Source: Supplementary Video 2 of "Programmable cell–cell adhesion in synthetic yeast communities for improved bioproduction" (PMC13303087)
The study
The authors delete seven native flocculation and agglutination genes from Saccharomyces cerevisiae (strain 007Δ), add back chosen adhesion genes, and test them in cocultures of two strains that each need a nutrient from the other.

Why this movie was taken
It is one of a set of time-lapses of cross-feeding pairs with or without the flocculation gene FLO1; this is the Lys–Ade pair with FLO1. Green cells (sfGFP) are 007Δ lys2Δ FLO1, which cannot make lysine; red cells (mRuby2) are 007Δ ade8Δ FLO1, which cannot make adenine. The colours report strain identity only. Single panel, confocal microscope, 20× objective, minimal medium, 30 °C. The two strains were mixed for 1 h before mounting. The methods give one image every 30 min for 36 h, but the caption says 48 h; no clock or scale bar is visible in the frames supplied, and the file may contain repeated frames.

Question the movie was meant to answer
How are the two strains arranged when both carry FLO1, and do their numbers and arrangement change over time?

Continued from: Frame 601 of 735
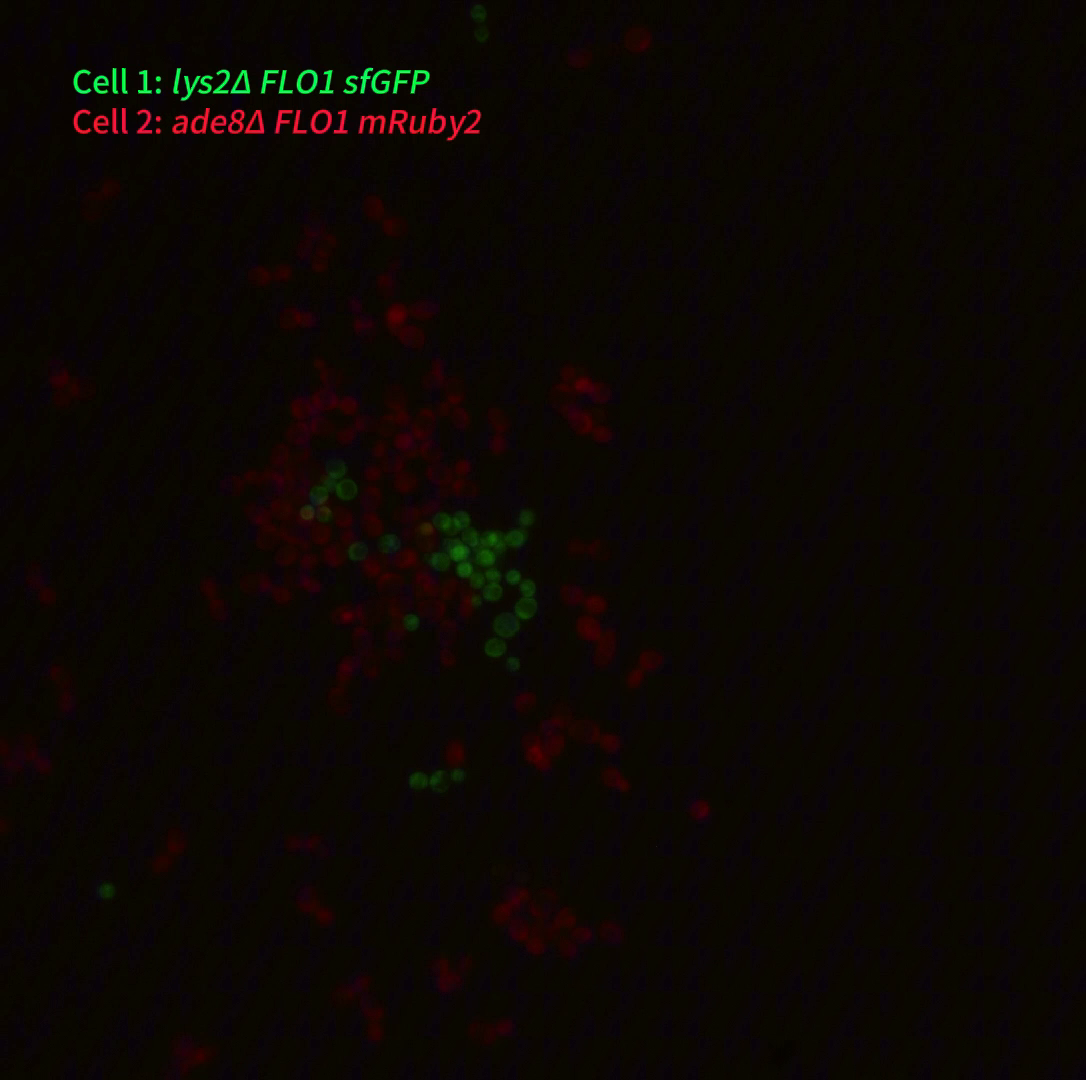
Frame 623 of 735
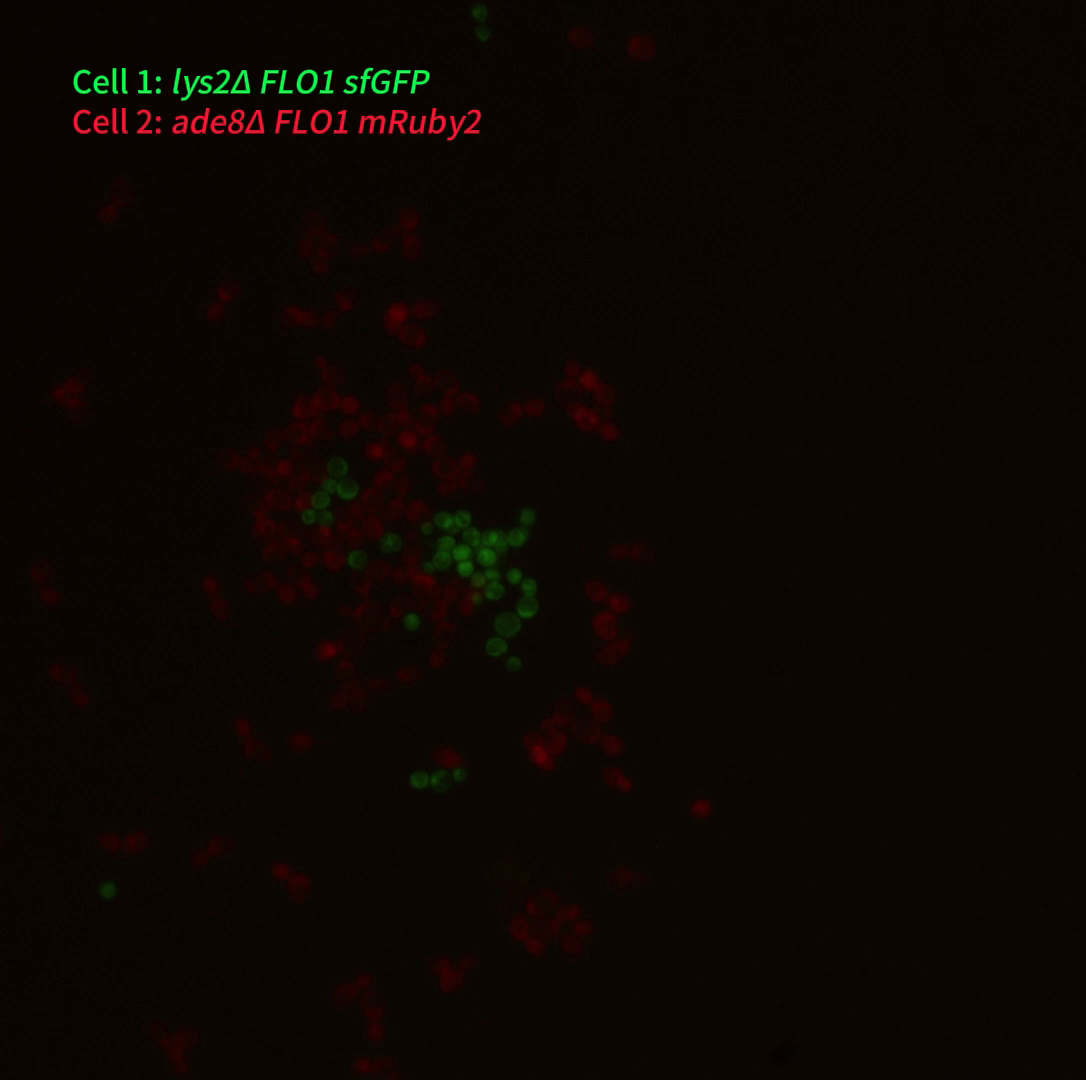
The ade8Δ cells are letting go of most of the lys2Δ cells they had settled over, so even the longer contacts are proving reversible. The overlap at the floc's left edge clears first. Over the upper-left six, the mixed signal then leaves one of the two lowest cells and strengthens over the cell above them, before clearing almost completely by the next image and leaving all six lys2Δ cells in place. That qualifies my last note: those contacts outlasted the passing ones, but were not lasting bonds. Late on, mixed signal appears over a cell or two at the lower floc, so ade8Δ cells are probably shifting under or over the mass, although a focus change could alter overlap too.

Elsewhere, an ade8Δ doublet above the right flank swings sideways toward the upper-right group while staying paired, as a mother and daughter would. A doublet beside the right flank leaves early.

The lys2Δ trio and flank pair keep their numbers. A faint small cell at the main body's left edge stands out more clearly, but could be focus rather than a bud. Over about 1.5 hours, neither strain shows a clear birth.

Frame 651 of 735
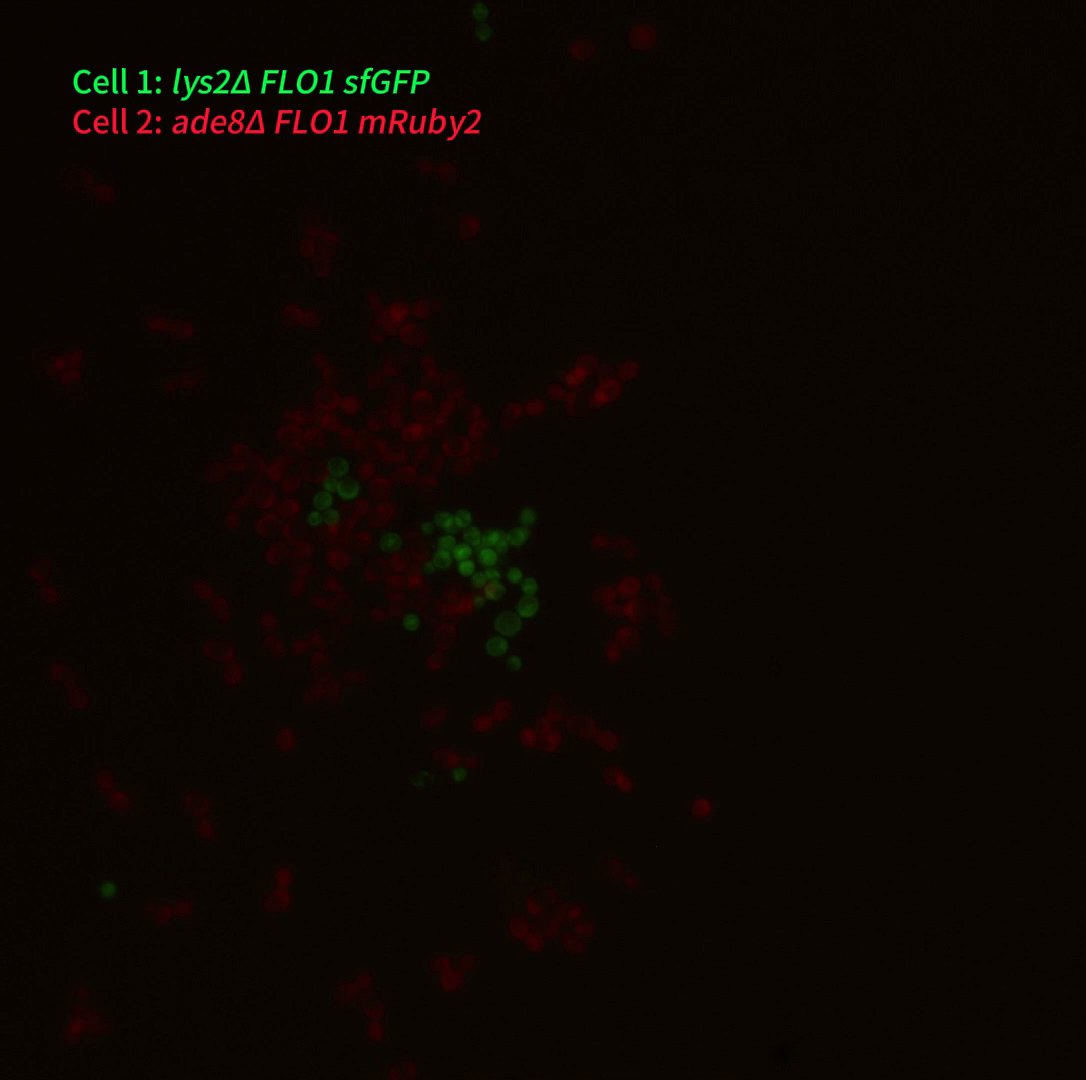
The lys2Δ strain is losing cells again, and two of them appear to be dying in place. The left cell of the flank pair disappears first, within a single image, so it may have detached, moved out of focus or lysed. Later the large middle cell of the isolated trio collapses: its sfGFP falls to about a third in one image and to near background in the next. Its left neighbour turns into a ragged crescent and fades to about a third of its brightness over four images. Neither moves, and the right-hand cell stays as bright as before, which argues against bleaching, defocus or drift and for lysis or leakage of sfGFP. In other work, lysine-starved lys2Δ cells die rapidly and lose their fluorescence [PMC7470746]. An ade8Δ cell has stayed close beside this trio without preventing it.

The upper-left six remain, though their lower cells shift slightly together, so they are not all rigidly fixed. At the lower floc, mixed signal passes from one lys2Δ cell to its neighbour, as expected if ade8Δ cells slide over or under them.

The ade8Δ cells gather into a broader cluster beside the right flank, while the upper-right group and the lower file stretch out late. They also crowd above the six, but arrivals could explain this; no birth is clear in either strain.

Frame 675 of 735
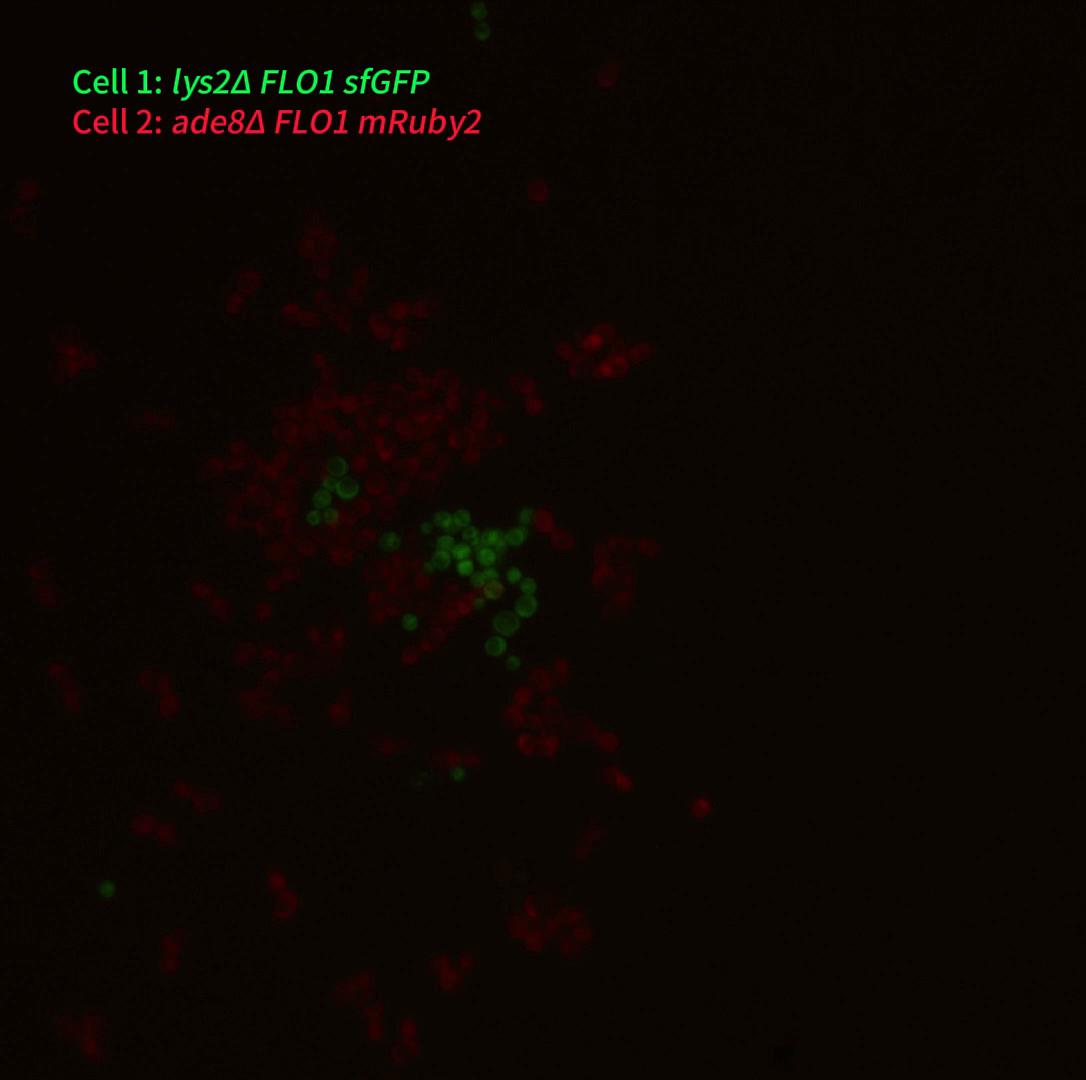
The ade8Δ cells keep testing and breaking contacts, while most lys2Δ cells hold steady for roughly another 1.5 hours. Late on, an ade8Δ doublet beside the right flank, probably from the cluster there, swings inward and comes to rest against the tip of the lys2Δ mass. Another doublet comes free of the bridge toward the upper-right group and turns while staying paired. Below, the ade8Δ file under the floc pivots toward the lone lys2Δ cell, and the stretched lower group draws up into a column nearer the floc. Such swinging about one end suggests chains held by a few flexible bonds and pushed by flow.

One lys2Δ cell at the lower floc keeps its mixed signal throughout, so some overlap lasts, although overlap does not prove adhesion. The main body and the upper-left six lose no clear member. The damaged trio cell goes on fading in place, to little more than a fifth of its earlier brightness, while its right-hand neighbour stays unchanged, as expected if a dead cell is slowly losing its contents. Neither strain shows a clear birth, so renewed proximity has still brought no visible recovery of lys2Δ growth.

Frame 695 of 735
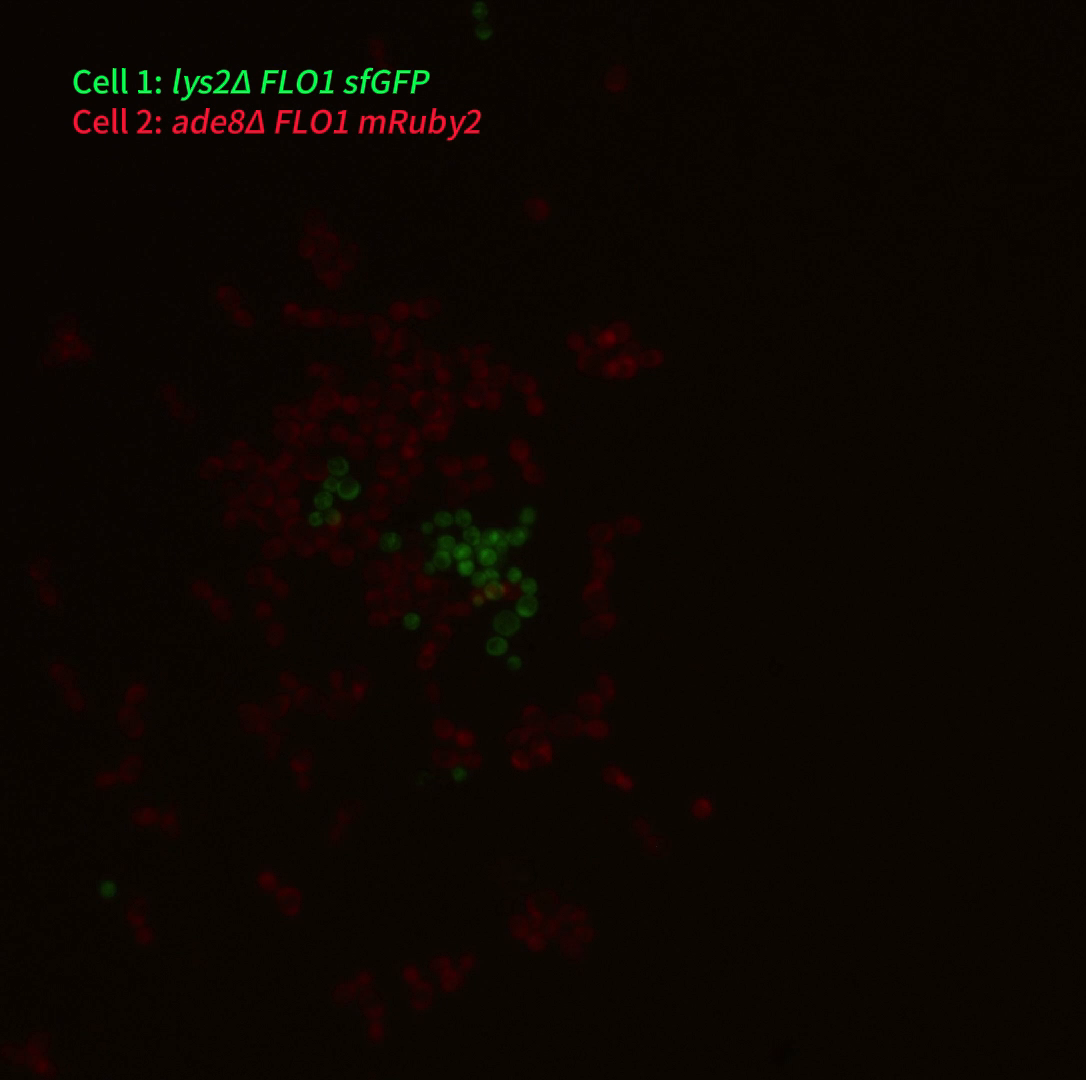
The ade8Δ cells loosen on nearly every side, and even their attachment to the lys2Δ tip proves temporary. The doublet resting there first swings upright, then leans back onto the tip for a single image, less than half an hour. By the end it has left, and a doublet a little farther out is probably the same one. Pivoting before release fits a small patch of weak Flo1 bonds tugged by flow, though a chance resting contact is possible. Beside the right flank, the cluster draws out into a thin file, the column below scatters into small groups, and a few cells separate from the large ade8Δ body toward the floc.

Elsewhere contact increases: mixed signal strengthens over one of the upper-left six, and at the lower floc it spreads to a small neighbour as the ade8Δ file breaks up and one cell lodges beside it.

The lys2Δ cells keep their numbers and places, apart from the damaged trio cell, which goes on fading where it lies, so shifting partners still bring no visible growth. ade8Δ births remain inseparable from movement.

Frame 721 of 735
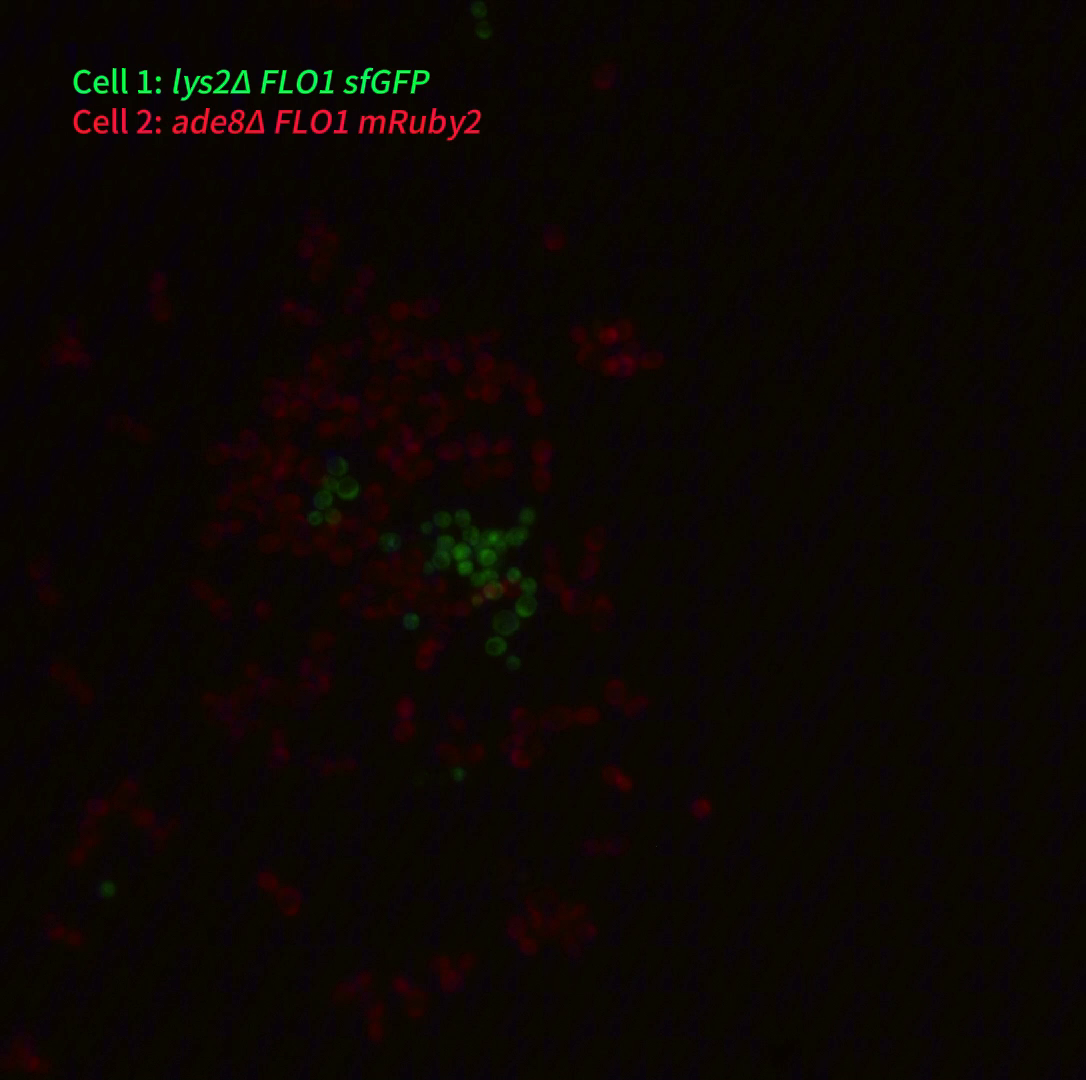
The ade8Δ cells keep breaking and remaking their contacts, while the lys2Δ cells show no visible growth. Beside the right flank, the thin ade8Δ file holds at first and then breaks up within an image or two. Some of its cells end nearer the lys2Δ edge, without clear attachment. The doublet above that flank pivots upright but stays paired, again as expected if mother–daughter attachment outlasts the Flo1 bonds between pairs. Above the main lys2Δ body, ade8Δ cells line up in a loose row, and others toward the lower left gather into an arc near an isolated lys2Δ cell. The groups below the floc scatter, so these gatherings are probably rearrangement and not births.

Mixed signal persists over one of the upper-left six and two lower-floc cells, so a few overlaps last for hours. The main body and all six remain. The damaged trio cell is down to a trace at its old position, less than a fifth of its original brightness, while the neighbour to its right shines as before; it is almost certainly dead.

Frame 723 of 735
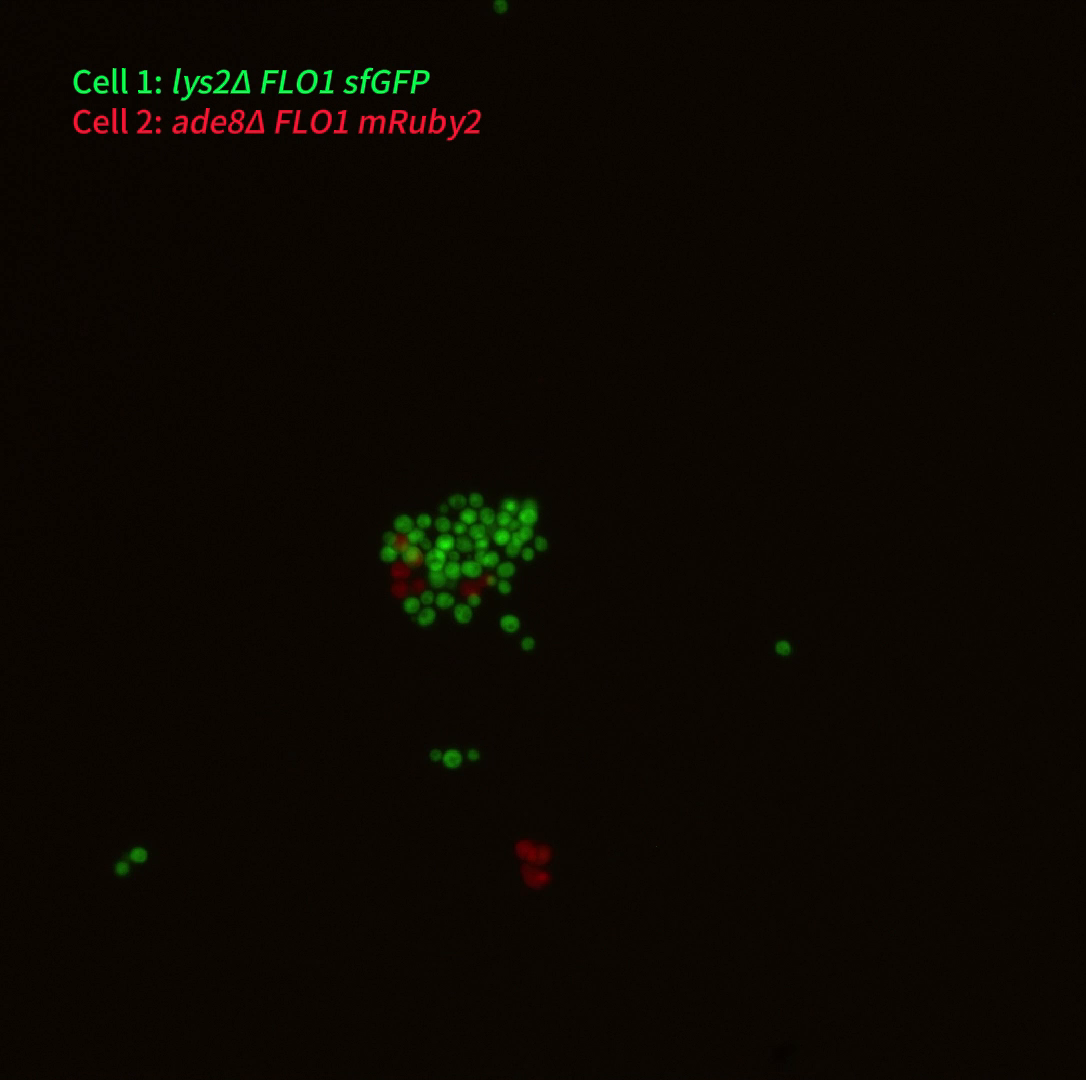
Neither strain has regrouped here: the recording has almost certainly returned to its starting image. Lost lys2Δ cells cannot reappear, nor can scattered ade8Δ cells vanish and the compact mixed floc re-form, within two frames. The original isolated trio, distant pair and detached ade8Δ clump are all back too.

The jump does set start and end side by side. The ade8Δ strain went from roughly a dozen cells to a loose population of probably two to three hundred, covering about 25 times the area. Most of that gain lies around the lys2Δ cells and only about a tenth at the margins of the field, so growth on partner-supplied purine probably explains much of it, though cells drifting in must contribute. The lys2Δ strain fell from about 50 floc cells to perhaps 30–40, split into a main body and satellites. Its survivors look dimmer and more hollow, which could mean enlarged vacuoles under starvation, although bleaching or focus could contribute. So FLO1 did not keep this floc intact and mixed, and the benefit of cross-feeding looks one-sided here.

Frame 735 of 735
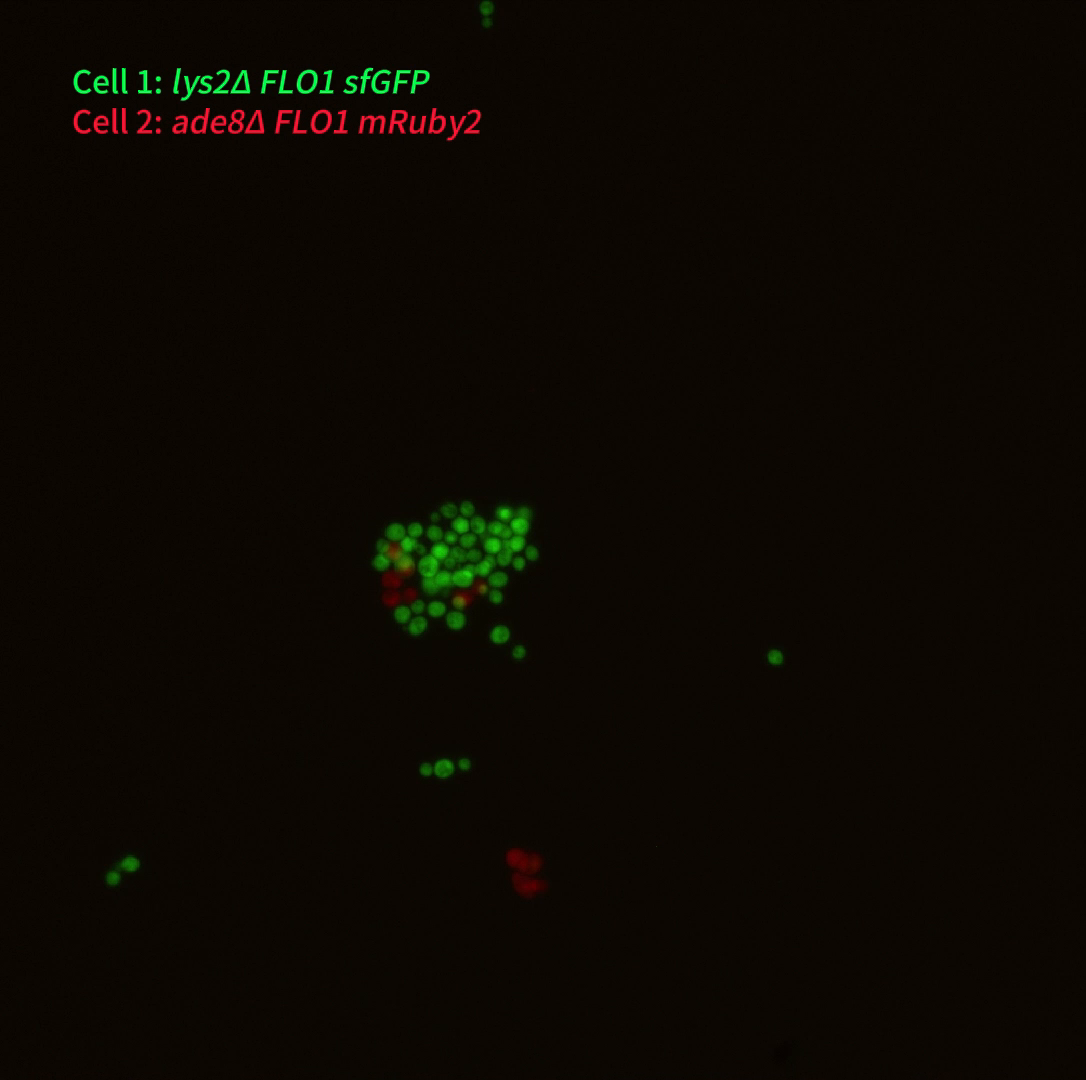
The community is not advancing here: the replay has moved on by one image, repeating the first real step of the experiment, when both strains still sit together in one floc. The same lys2Δ cell settles onto the ade8Δ cells at the lower edge, the left small cell of the isolated trio swings slightly, and otherwise nearly all cells keep their neighbours. The whole field shifts together, bringing a second small lys2Δ cell into view at the upper border, so that is not a birth.

This second look tempers one reading. Dark, probably vacuolar areas also appear in some lys2Δ cells now and vary with focus, so the later hollow look is weaker evidence of starvation than I suggested. These well-filled, brighter lys2Δ cells are the strain's state before prolonged lysine shortage.

